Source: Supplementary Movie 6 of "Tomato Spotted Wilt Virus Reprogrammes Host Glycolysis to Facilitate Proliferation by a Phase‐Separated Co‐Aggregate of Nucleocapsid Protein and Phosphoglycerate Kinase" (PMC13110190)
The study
The authors examine the nucleocapsid protein (N) of tomato spotted wilt virus in leaves of the plant Nicotiana benthamiana. N packages the viral RNA and was already known to form cytoplasmic inclusion bodies. They ask how these bodies form, which host factors are involved, and what affects them.

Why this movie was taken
It is part of the basic description of bodies formed by wild-type N alone. Leaf cells transiently express N fused to YFP after Agrobacterium infiltration and are filmed live by confocal microscopy 48 h after infiltration. No drug treatment is mentioned. Green is N-YFP; the paper calls the bright granules inclusion bodies. Single panel, 63 frames; the printed clock runs from 0 to about 1 min 55.5 s, so about 1.9 s per frame if evenly spaced. Scale bar 10 µm. Identified from the caption number; a companion movie uses the same construct and time point, so the two are hard to tell apart from the frames alone.

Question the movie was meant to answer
How do the N-YFP inclusion bodies behave over about two minutes, and does their position, shape, size or number change?

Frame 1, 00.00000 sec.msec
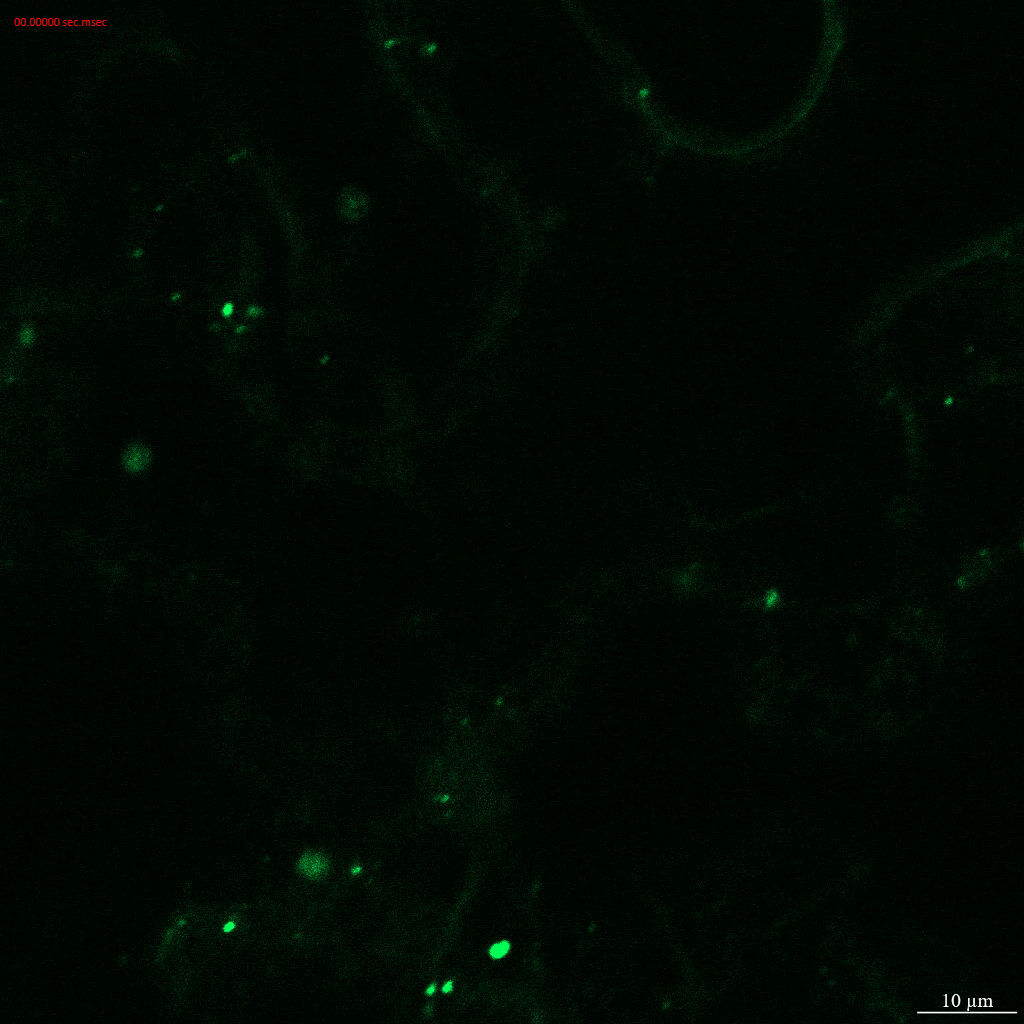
These are leaf cells, probably epidermal pavement cells, in which a large central vacuole presses the cytoplasm into a thin layer under the wall and into strands crossing the cell. The faint curved bands of N-YFP trace this cytoplasm along lobed cell margins, and the dark interiors are probably mostly vacuole. In plant cells, myosins walking along actin filaments drive cytoplasmic streaming and can carry organelles and other bodies at micrometres per second. N binds RNA and self-associates, so at high concentration it can gather into inclusion bodies; here it does so without the other viral proteins.

Two days after infiltration, N already occupies two pools: a weak dispersed one in the cytoplasm and a concentrated one in scattered bodies. Most bodies are 1–1.5 µm or smaller, while the brightest is a compact oval about 2.4 µm long and 1.7 µm wide, which could be one body or two pressed together; its signal is saturated, so no internal boundary could show. Several sit close together, including a tight pair near it and a small cluster in another cell. Rounder, dimmer bodies about 3 µm across may be looser N assemblies, bodies out of focus, or N-YFP associated with another structure.

One frame cannot show movement, fusion or division. The movie will test whether bodies travel, meet, merge, split or change shape, bearing in mind that a body leaving the thin optical section would also seem to vanish.

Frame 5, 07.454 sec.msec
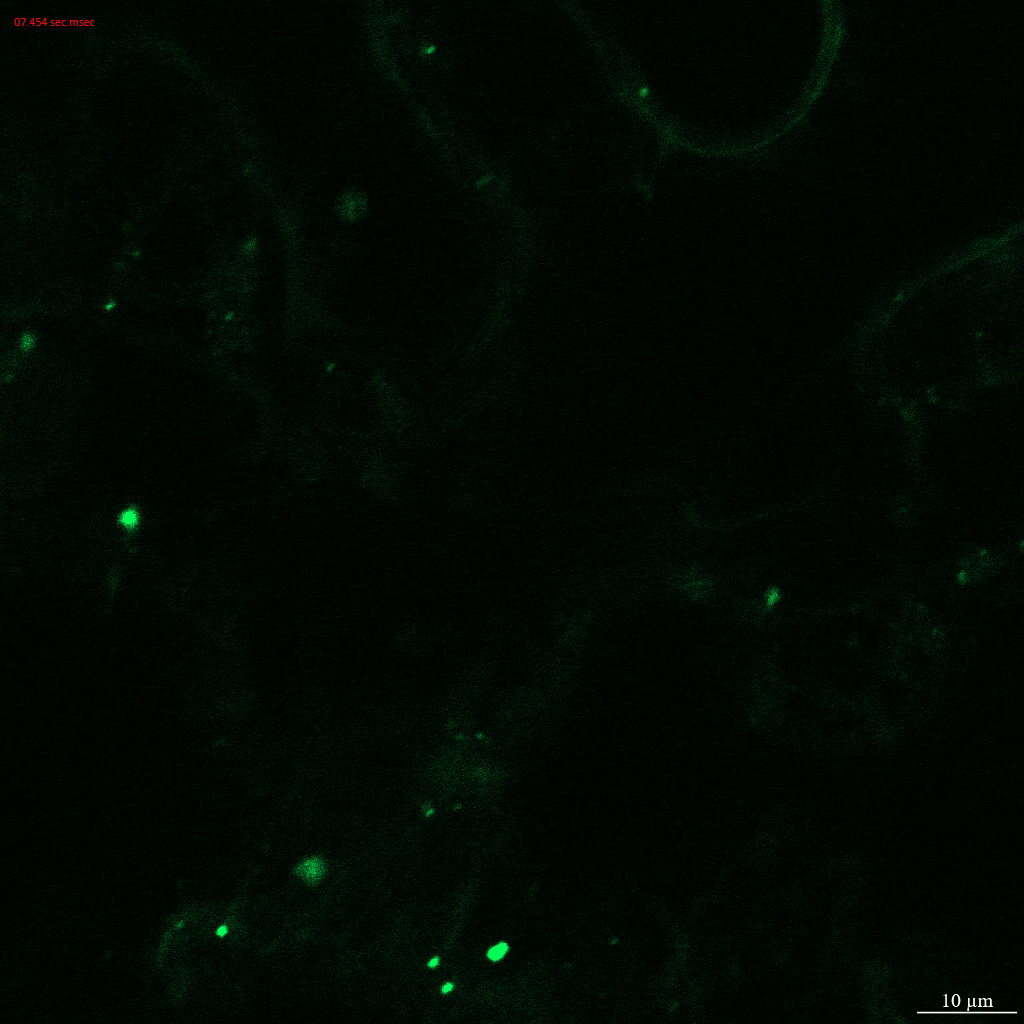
The cells are carrying N-YFP bodies through the cytoplasm individually, so some travel while close neighbours stay put, which rules out drift of the whole leaf. In the small cluster, the brightest body pauses, then moves away about 7 µm and dims, while its companions fade or scatter. A large body lower in that region barely shifts for two seconds, then covers about 5 µm in the last four, peaking near 1.7 µm/s. Such stop-and-go motion fits actomyosin-driven streaming, though nothing here identifies the motor or track.

That body sharpens and brightens as it travels, so its earlier dim, wide outline was probably defocus rather than loosely packed N. The other dim ones remain unresolved.

The tight pair separates from under 2 to nearly 3 µm instead of merging, so close contact does not guarantee fusion. The brightest body holds its place and its compact oval outline, with no waist. No fusion is visible, and lost bodies may simply have left the optical section.

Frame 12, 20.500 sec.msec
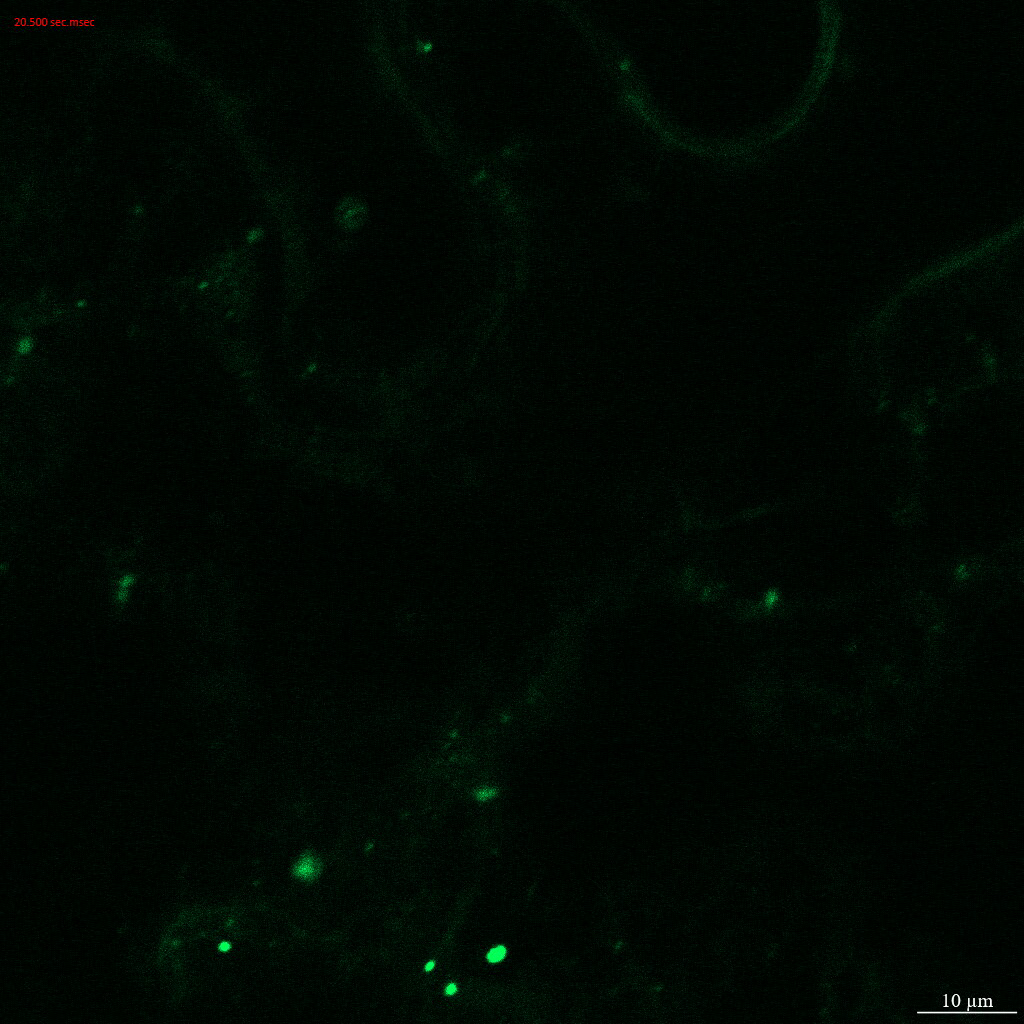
Streaming cytoplasm is still carrying some N bodies while others stay put. The large travelling body from the last note runs on at nearly 1 µm/s, then stalls after about 6.5 µm. It draws out toward a small dim granule lying ahead of it, and at about 13 s the two are clearly apart, about 3.6 µm with a dark gap between. The large body then dims sharply and settles beside a second lobe, about 1.5 µm away, where the small granule had been. The doublet is therefore more likely two bodies brought side by side than one stretched body, although a shed fragment cannot be excluded. Bleaching is unlikely to explain the dimming, since the brightest body keeps its intensity; it probably sinks partly out of focus. A small granule elsewhere drifts about 7 µm at roughly 0.5 µm/s, and another slides about 3 µm along the cell margin.

A body brightens within cytoplasmic haze over about four seconds, more likely entering the section than assembling.

The brightest body holds its place and shape. The separated pair opens to nearly 5 µm around 17–19 s, then returns to about 3 µm without fusing. One dim round body shows a brighter centre and a faint shoulder near its edge, so N-YFP may be coating an organelle, though this is tentative.

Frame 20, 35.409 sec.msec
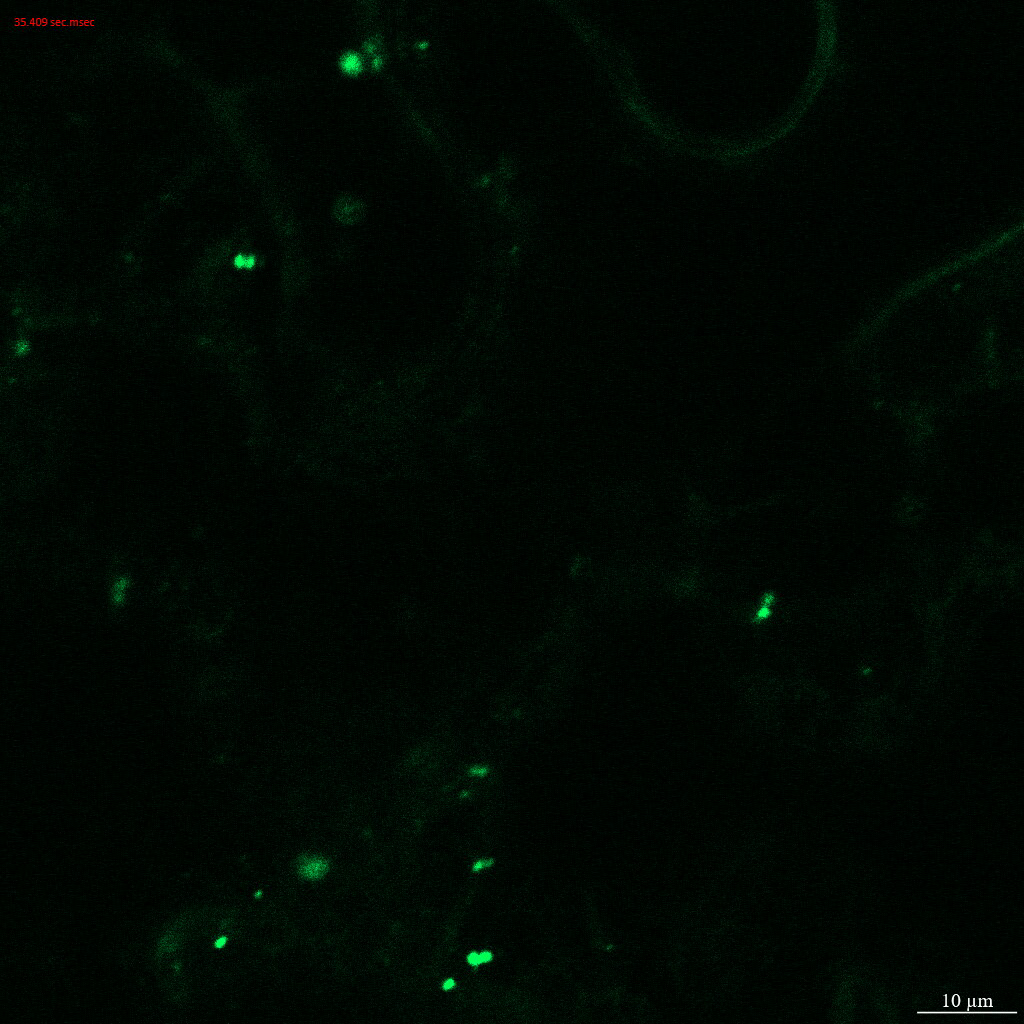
Streaming now brings N bodies together as well as apart, while the brightest body begins to change shape. After holding a compact oval for about 25 s, it shifts about 2 µm, lengthens to nearly 3 µm and develops a waist from about 26–32 s, becoming an unequal dumbbell. One body being drawn out and constricted would look like this; so would two attached bodies turning side-on, and the saturated signal hides any boundary between them. The lobes stay joined.

One member of the separated pair leaves its partner, travels about 11 µm along the cytoplasm and stops against a second granule, forming a lopsided doublet that holds for several seconds. Elsewhere a granule enters the section and closes the last 3 µm onto a stalled body, touching it in this frame. Another doublet sharpens nearly in place with both lobes distinct, and two large bodies stream in together before one dims.

Contacts so far give doublets rather than single rounded bodies. Low-viscosity droplets this small would usually round up within seconds, so these may be slow to coalesce, held side by side, or kept stretched by streaming. One body nearly vanishes and a similar one returns close by, which favours focus changes over dissolution.

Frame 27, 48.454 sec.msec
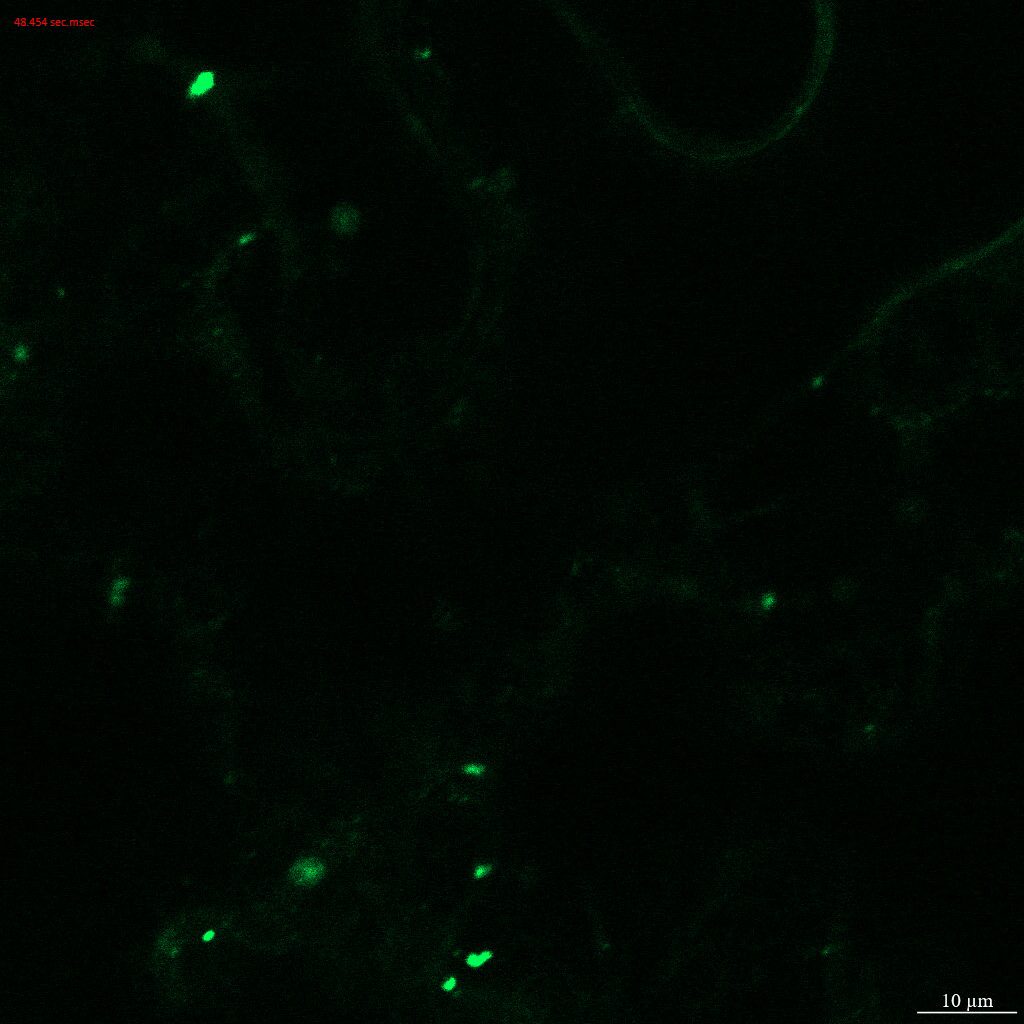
Streaming keeps carrying N bodies at very different speeds, and one contact now looks like a possible fusion. A granule follows the thin cytoplasm along a lobed cell margin for about 24 µm in 11 s, accelerating to about 3.5 µm/s and then slowing, the fastest run so far and within the range for plant myosins. The large body near several small granules leaves them, broadens and dims as it crosses out of focus, then sharpens again after about 11 µm. At about 45 s it shows a second, dimmer lobe, either a body it has met or the companion it entered with coming back into focus. Within about two seconds the gap closes and the two form one elongated body. This could be coalescence, but overlapping lobes or saturated signal could hide a gap.

Other contacts fail. The granule that had just touched a stalled body is gone from its side within two seconds, so that contact was transient. Another doublet narrows to one spot but also dims strongly, which fits tilting or partial exit from the section better than fusion.

The lower dumbbell stays joined while its waist narrows slightly, as though still being constricted or pulled apart; its neighbour is nearly stationary.

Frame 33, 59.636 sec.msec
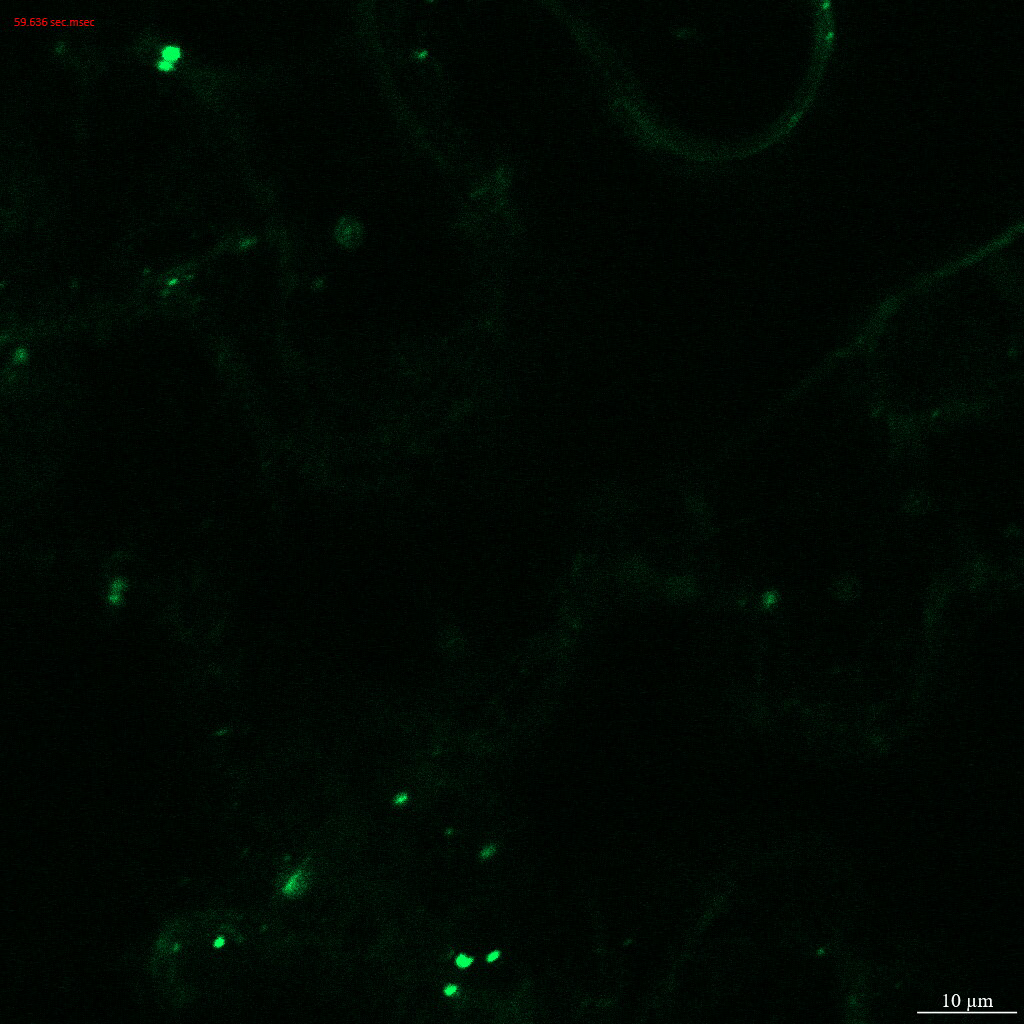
The brightest N body divides in this interval. The dumbbell lengthens to more than 3 µm, its waist thins to a narrow bridge, and between about 54 and 58 s it gives way; the two unequal parts end about 3 µm apart. Together they cover about the same area as the parent, so nothing obvious is lost. A compact oval that lengthened, necked over about 25 s and broke is what fission of a deformable body would look like, perhaps by streaming pulling on one end. Release of two long-adhering bodies remains possible, because saturation hid the inside of the oval.

The compact body I offered as a possible fusion moves about 4 µm and turns into an unequal doublet with a distinct waist. Its ends had stayed about 2 µm apart throughout, which weakens the fusion reading: saturated signal had probably masked the waist.

Transport remains stop-and-go. One body waits, jumps about 3 µm, pauses for about 4 s, then moves again. A small granule runs at roughly 2 µm/s and slows at a strand dotted with tiny granules.

The rimmed round body persists, still compatible with N-YFP around an organelle, while another round body abruptly becomes streaked, perhaps by tilting or overlap with a granule.

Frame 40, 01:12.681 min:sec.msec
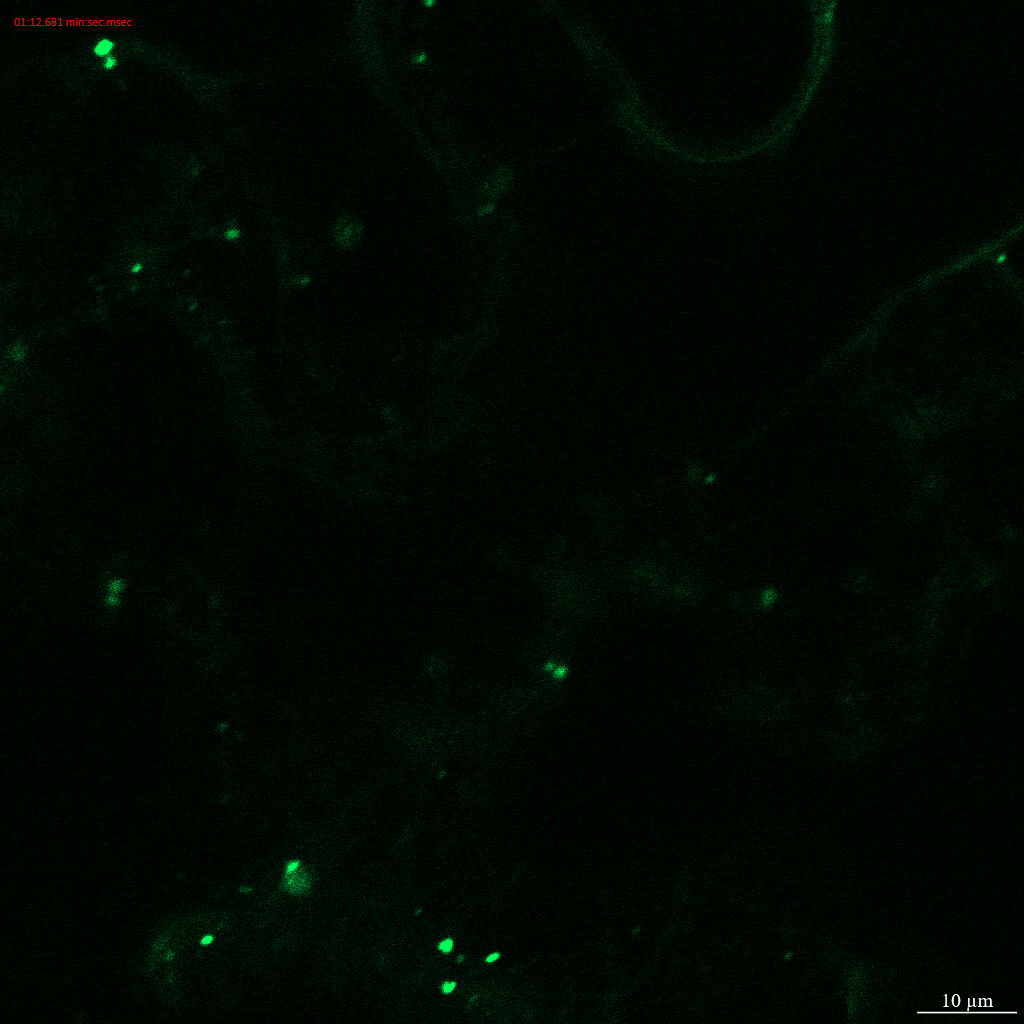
Streaming delivers a granule to one of the round bodies, and contact again stops short of visible fusion. The granule runs about 12.5 µm at roughly 1.1 µm/s through the cytoplasm, reaches the edge of the dim 3 µm body and stays there for the last two seconds, still sharply distinct from it. Whether it is tethered or merely stalled needs a longer watch. That round body loses its streak before the granule arrives, so the streak was probably another granule passing over it.

The unequal doublet near the upper cell margin travels about 6.5 µm, speeding up late, and its axis turns while both lobes persist. The pair therefore moves as a unit, which supports adhesion rather than coalescence. The two products of the divided body do not rejoin: the larger one hops about 2.5 µm at around 1:03, widening the gap to over 5 µm, then eases back to a little under 5 µm, while the smaller stays put. Each is compact, with no thread visible between them.

A new bright doublet appears where two dim spots already lay, so it probably came into focus rather than assembling. The rimmed body does not move.

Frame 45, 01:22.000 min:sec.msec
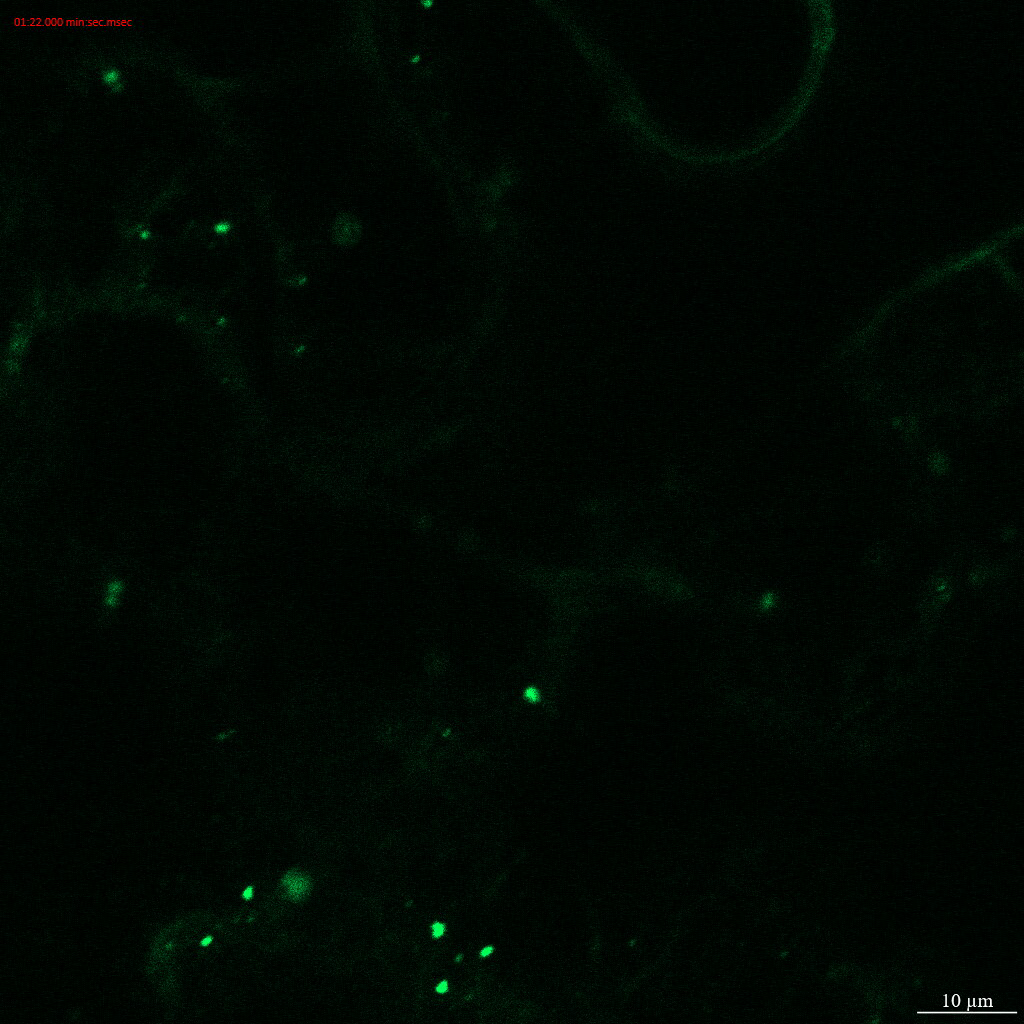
Streaming pulls the granule off the dim round body, so that contact was a pass-by rather than a docking. It starts leaving almost at once, peaks near 1.4 µm/s, then slows about 5 µm away. The round body keeps its place and outline, with no visible sign that the two merged.

The doublet in the middle of the tissue gives the best fusion candidate so far. Its members part to nearly 2 µm, come back together within two seconds, and end as one compact body about 1.6 µm across. The earlier compact body reopened, however, so overlap along the line of view remains possible; staying single through later motion would favour coalescence.

The doublet near the upper cell margin reverses course, narrows to one bright spot and then dims, more consistent with turning and leaving focus than with fusion. The former dumbbell halves are now about 5.5 µm apart, while the left-hand doublet stays two-lobed and stationary.

